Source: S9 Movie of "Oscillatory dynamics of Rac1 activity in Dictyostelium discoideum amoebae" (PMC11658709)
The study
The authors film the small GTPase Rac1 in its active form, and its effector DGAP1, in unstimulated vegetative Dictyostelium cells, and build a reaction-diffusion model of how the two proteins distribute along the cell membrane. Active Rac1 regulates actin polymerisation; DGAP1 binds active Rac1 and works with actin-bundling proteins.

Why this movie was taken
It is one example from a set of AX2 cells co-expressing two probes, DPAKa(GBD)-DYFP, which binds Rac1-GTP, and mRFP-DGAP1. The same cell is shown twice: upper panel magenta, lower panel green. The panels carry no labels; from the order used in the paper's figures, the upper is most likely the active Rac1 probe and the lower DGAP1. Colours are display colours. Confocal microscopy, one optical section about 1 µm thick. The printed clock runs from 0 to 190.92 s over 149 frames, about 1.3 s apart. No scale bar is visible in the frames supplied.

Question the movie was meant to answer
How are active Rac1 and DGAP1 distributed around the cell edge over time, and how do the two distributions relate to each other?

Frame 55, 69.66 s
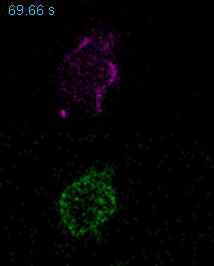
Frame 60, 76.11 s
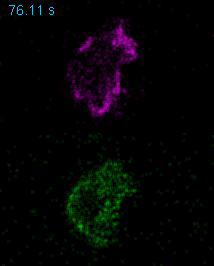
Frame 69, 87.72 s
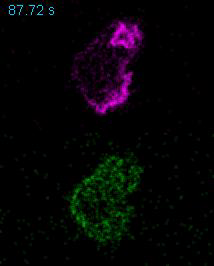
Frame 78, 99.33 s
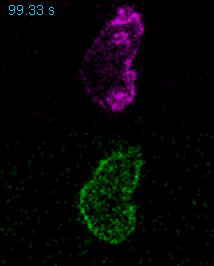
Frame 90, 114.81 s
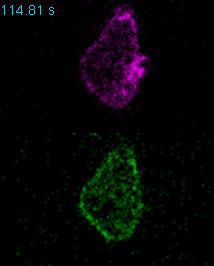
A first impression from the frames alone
The abandoned front may leave a lasting seed: the winning front re-emerges in about the same place some 40 s later. Frames: the front of about 55-65 s draws back, is partly lined by DGAP1 near 71-76 s, and becomes a recess between two stronger fronts. A thin active-Rac1 line still crosses the recess at 76, 87, 92 and 98 s, then thickens and protrudes from 102 s at nearly the same position in the field, facing a similar way. This front outlasts both lobes. Inference: residual Rac1, a retained activator or a substrate contact could act as directional memory, so the two-front episode would be a detour rather than a new choice. Chance, or the recess simply being the midpoint between two competing fronts, could do the same.

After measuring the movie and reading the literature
A fading front regrows on the same side
In one crawling amoeba a front of active Rac1 fades, two lobes grow beside it, and the next lasting front forms in the same part of the cell's leading side; but across five movies (one cell each) new fronts arose at sites used 20-60 s earlier 57 times in 97, against 59.5 expected, so the return needs no lasting mark beyond ordinary front-back polarity.

The first reader saw a front withdraw, two lobes flank its place, and a lasting front return there about 40 s later, and proposed a lasting seed. What set the place cannot be tested here: there is no upstream or adhesion marker. 

The episode is real, once in one cell. Active Rac1 at the old site drops from about 150 to 53 grey levels by 74 s and is back at 150 by 102 s. The late peak lies 19 px further right in the field because the cell moved; relative to the centroid it is within about 6 px. DGAP1 briefly nears rear level there at about 70-76 s. The central front outlasts both lobes. 

The details differ. The upper half of the old front falls to about rear level; the lower half stays at 1.6-2 times it, more if a dimmer stretch of rear is used. That half is brightening by 76-79 s, well before the late protrusion. By eye it runs on into the new lower lobe; the contour kymograph shows a gap between them at frames 60-64, closed by frame 65. Residual patch and lobe spread therefore cannot be separated as the source. From about 107 s the domain spreads back over the trough. 

The proposed test was run on this movie and S3, S5, S6 and S8, one cell each. New fronts fell on sites active 20-60 s earlier 57 times in 97, against 59.5 expected from the same sites in distant windows; for 5-30 s, 43 in 99 against 51.8, a figure biased low by the onset definition. S6 alone lay above expectation, by about one event. A null that ignores polarity had suggested an excess in S5. With the mean profile removed, Rac1 autocorrelation in this cell is 0.50 at 10 s and negative at 40-50 s, though mean removal itself biases it downwards. The onset test had no positive control. S5 shows a similar episode by eye. 

The source calls this cell a stationary monopole, illustrates it with one frame and states that such domains fluctuate in intensity on shorter time scales. Positional memory of tens of seconds and polarity-axis memory of about 2 min are published for Dictyostelium, as is a cortex made more excitable by past pseudopods; neutrophil-like cells instead inhibit used fronts. 

Conclusion: a correctly spotted event, explicable by ordinary polarity; the lasting-seed reading has no support in these counts and is not excluded for this one cell.

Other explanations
1. Local memory (residual Rac1 or retained activator). For: cell-relative place within about 6 px; lower half 1.6-2.0 times rear; gap from the lower lobe at frames 60-64. Against: upper half reached rear level; no pooled onset excess, and the only positive difference is S6, 6/9 v 4.7 or 5.5. The test needed, Ras or PIP3 in the recess across many cells, cannot be run. About 15%. Published positional memory holds about 28 s then decays with half-time about 13 s. 
2. Re-invasion by the lower lobe alone. For: lobe and patch merge by frame 65. Against: the patch is present before that. Not separable from the best explanation without a material marker. 
3. Midpoint between two competing fronts. For: both fronts near -20 degrees. Against: does not explain the offset towards the lower lobe. About 10% as sole cause. 
4. Fixed substrate contact. No adhesion signal: untestable. Against: the site moved 19 px right with the cell. About 3%. 
5. Local inhibition at used fronts, as in HL-60 cells. The 5-30 s total, 43/99 v 51.8, leans that way, but the onset definition excludes sites active just before, biasing it low. No claim.

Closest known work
Nearest, PMC7877599 (opened by passages), van Haastert 2021: Dictyostelium pseudopods restart at the position of the one before last (memory about 20-28 s, attributed to SCAR), and a roughly 2 min memory of the polarity axis keeps pseudopods in the global front. Same: return to a former site, front-limited positions. Differs: tracks pseudopods, not Rac1; gap here about 30-45 s. Left as new: only a Rac1 view of one such event. 
PMC3310873 (opened by passages), Cooper 2012: past pseudopod activity makes local cortex more excitable, which is the proposed reading; a model with pseudopod data, no Rac1. 
PMC7465517 (opened by passages): essay on the same two memories. 
PMC10553818 (opened by passages), HL-60: local negative feedback of Rac at used fronts, recovery half-time 89-90 s; the opposite prediction. 
PMC10150694 (seen in search, not opened): neutrophil-like cells with split fronts commit late to one edge. 
PMC2668753, PMC2920832 (seen in search, not opened): ordered pseudopod splitting near the current tip.

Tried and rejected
Panel registration checked (offset 132 rows, -2 columns, overlap 0.83). A first onset null, a random free contour site, gave S5 21/25 v 12.8 and S10 2/2 v 0.8, but S9 1/4 v 1.8, S3 10/21 v 12.5, S6 3/8 v 2.4, S8 15/25 v 15.7. The S5 excess, which looked like memory, ignores polarity and vanishes against the same site in distant windows (14 v 14.0). S6 and S8 were unstably segmented in a check (area CV 1.05, 0.55) and redone (0.04, 0.10). Positive control for the persistence measure: mean-removed autocorrelation at 10 s is 0.41-0.51 in S3, S5, S6, S8 and S9 (S10, -0.17). No positive control was built for the onset test, so its null result is weak, and this movie contributes only 2-4 onsets. An earlier draft's title, that the front grows from the lobe's edge, was dropped because of the contour gap at frames 60-64.

